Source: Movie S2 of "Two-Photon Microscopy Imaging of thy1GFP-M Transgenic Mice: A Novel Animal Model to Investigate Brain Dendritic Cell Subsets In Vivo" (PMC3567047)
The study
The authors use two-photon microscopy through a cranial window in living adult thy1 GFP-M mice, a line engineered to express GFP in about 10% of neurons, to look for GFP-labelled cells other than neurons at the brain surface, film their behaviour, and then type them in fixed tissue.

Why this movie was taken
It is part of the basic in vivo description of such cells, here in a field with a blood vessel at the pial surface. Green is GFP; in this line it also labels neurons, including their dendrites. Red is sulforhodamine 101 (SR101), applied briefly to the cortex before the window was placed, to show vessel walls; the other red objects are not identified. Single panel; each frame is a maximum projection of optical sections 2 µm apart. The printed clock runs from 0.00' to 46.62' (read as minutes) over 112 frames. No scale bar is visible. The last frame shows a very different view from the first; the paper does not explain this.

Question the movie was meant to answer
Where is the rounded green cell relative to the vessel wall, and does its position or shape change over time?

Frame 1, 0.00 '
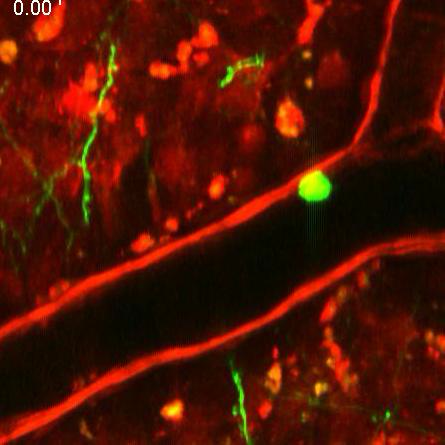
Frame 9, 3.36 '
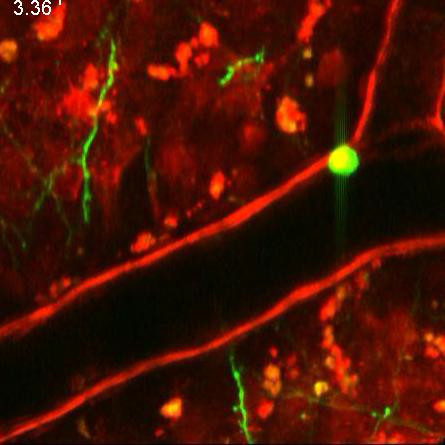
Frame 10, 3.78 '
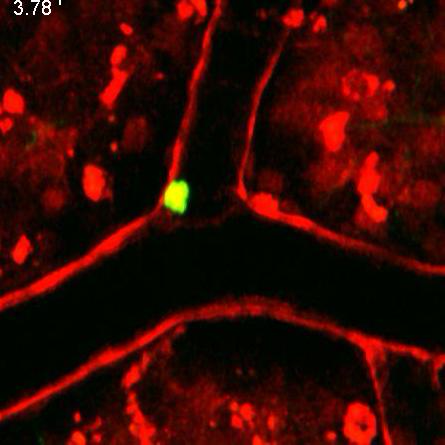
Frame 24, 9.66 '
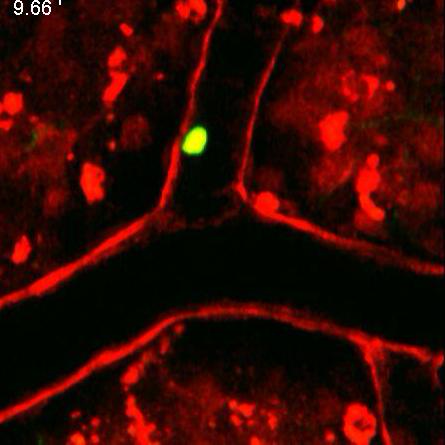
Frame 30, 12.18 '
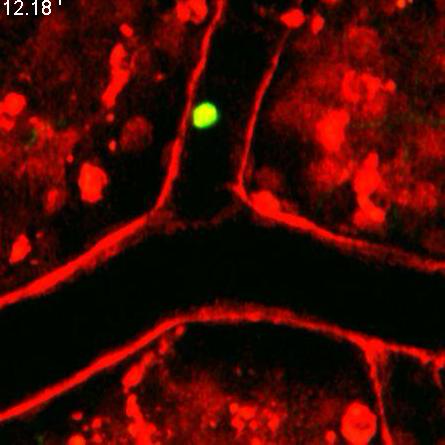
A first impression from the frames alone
A lone GFP-positive cell keeps one overall route along the vessel for most of the film, turning from a wide vessel into a narrower branch. Seen: the cell rounds the branch corner, moves up the branch, and between frames 31 and 88 follows an almost straight course with one stall and no reversal. Pace is similar before and after re-aiming, roughly one diameter per three minutes. Established: leukocytes patrol vessel walls or the outer pial surface by amoeboid crawling. Inference: such persistence without visible injury suggests surveillance guided by internal polarity, flow, a surface cue or confinement by the vessel. It assumes one cell across the re-aims.

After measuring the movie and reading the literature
Brain-surface vessel cell crawls steadily, with unfilmed gaps
In one film, a green immune-like cell creeps one way along a blood vessel at the mouse brain surface without reversing while it is watched, but two of the three camera moves hide unfilmed stretches, so the turn into the branch and a single continuous journey are inferred rather than seen.

What failed first. The claim of one filmed route, turning from a wide vessel into a branch, needs the cell followed through the re-aims. It is followed through only 1 of 3. At frames 9/10 it jumps 44 pixels, about four minutes at its own pace, and the corner lies mostly in that gap. At 30/31 it jumps 297 pixels and reappears beside the opposite wall. Only 88/89 is seamless, 5 pixels. The printed clock adds one normal interval each time, so it hides unfilmed time. Fig. 1B's times for the same shot also disagree with it. The last shot shows no clear vessel wall.

What holds. One compact GFP-positive cell is present in 109 of 109 frames. In all four shots its path is nearly straight, 0.94-0.98, with 0 of 105 steps backward along the shot's axis and 1 of 101 successive pairs opposed. It advances a diameter in about three minutes, with two slowdowns rather than one. Background drift is at most 1.8 pixels per shot. The fields do register into one connected vessel and branch. This is one cell in one movie, or two if the second cut joined different cells.

Elsewhere in the paper, 2 of 5 tracked cells move persistently (S3, S4) and 3 do not. At matched path length this cell is straighter: 0.97 against 0.89 and 0.81. Neither comparison cell is shown on a vessel, so the vessel's role is suggested, not tested.

Explanation. A leukocyte crawling on a pial vessel wall, its direction limited by the channel, fits best. The authors say it rolls inside, but rolling is 100-1,000 times faster than crawling. Inside or outside is unresolved: the depth view shows no clear lumen. Two results count against calling it simply a patrolling monocyte: it is slower than the published 9-17 µm/min under either plausible scale, and straighter than 0.5-0.6, though sparse sampling limits that comparison. Some small round meningeal GFP cells are monocytes (Fig. 2L), but this cell was not typed. Flow, cue, polarity and surveillance are all untested; there is no plasma label, second vessel cell or blockade.

The end of the film, a dim patch moving on after frame 109, shows neither detachment nor continued crawling.

Verdict: within-shot persistence is confirmed and visible in Fig. 1B without being measured. The filmed turn and single journey are not. It is a new case of a known kind, of low interest; its practical value is the warning about hidden time in the clock.

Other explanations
Rivals 1-4 overlap and do not sum to 1.
1. Crawling on the outer wall or in the perivascular space (about 25%). For: the paper describes fixed GFP+ cells in the perivascular space; no lumen outline in the depth view. Against: authors' statement.
2. Two cells joined at 30/31 (about 30%). Affects identity, not within-shot motion. For: 297 px gap, opposite wall. Against: only one such cell in each frame, same branch followed, similar size and pace.
3. Same cell carried or rolling fast during the unfilmed 30/31 gap (about 10%). Not excluded; it needs no missing half hour.
4. Passive drag by flow (about 10%). For: 0 of 105 backward steps, flow direction unknown. Against: lobes and two slowdowns.
5. Stage drift: excluded, at most 1.8 px per shot.
6. Straightness inflated by sparse sampling: partly true. Halving or quartering the sampling moves the main-movie value only from 0.94-0.98 to 0.97-1.00, but finer motion than 25 s cannot be recovered, so it is not comparable with 0.5-0.6 from faster recordings.

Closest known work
Nearest opened: PMC5742122 (review). Same: single leukocytes crawl slowly along healthy vessel walls, with or against flow. Differs: 9-17 µm/min, straightness about 0.5-0.63 in venules, other organs. Left as new: one slow, straight track of a thy1-GFP+ cell on a brain-surface vessel.
PMC3567047 (source, opened): same movie and the same one-way travel, called rolling inside a vessel; not quantified.
PMC8485030 (review, opened): lists brain among patrolled vessels; crawling 100-1,000 times slower than rolling; says straightness is poorly informative.
PMC5332504 (opened): intraluminal crawling of CX3CR1-GFP cells in spinal cord vessels, rare and local in naive mice, more in EAE.
PMC3898614 (abstract only): monocytes survey kidney capillaries in steady state.
Bartholomäus 2009 (T cells, meningeal vessels): reference seen in a check, not opened.

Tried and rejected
Stage drift as cause: rejected. Unrelated fields spliced: rejected. My first registration of 30/31 failed because it used large templates; the small-overlap masked version solved it. Clock as true elapsed time: rejected. 'One stall': replaced by two slowdowns. Backward-step count against one net axis as the only reversal test: supplemented by successive-step test, which found 1 opposed pair of 101, in frames 10-30. Sampling as sole cause of straightness: rejected within the paper's movies, not against the literature. Frame 110 as proof of detachment: not accepted; a dim patch continues for three frames and loss from the z-stack is equally open. The first peak search at frames 111-112 picked red bleed-through and was replaced after subtracting red. True speed, flow direction, vessel type, inside or outside: not determinable.

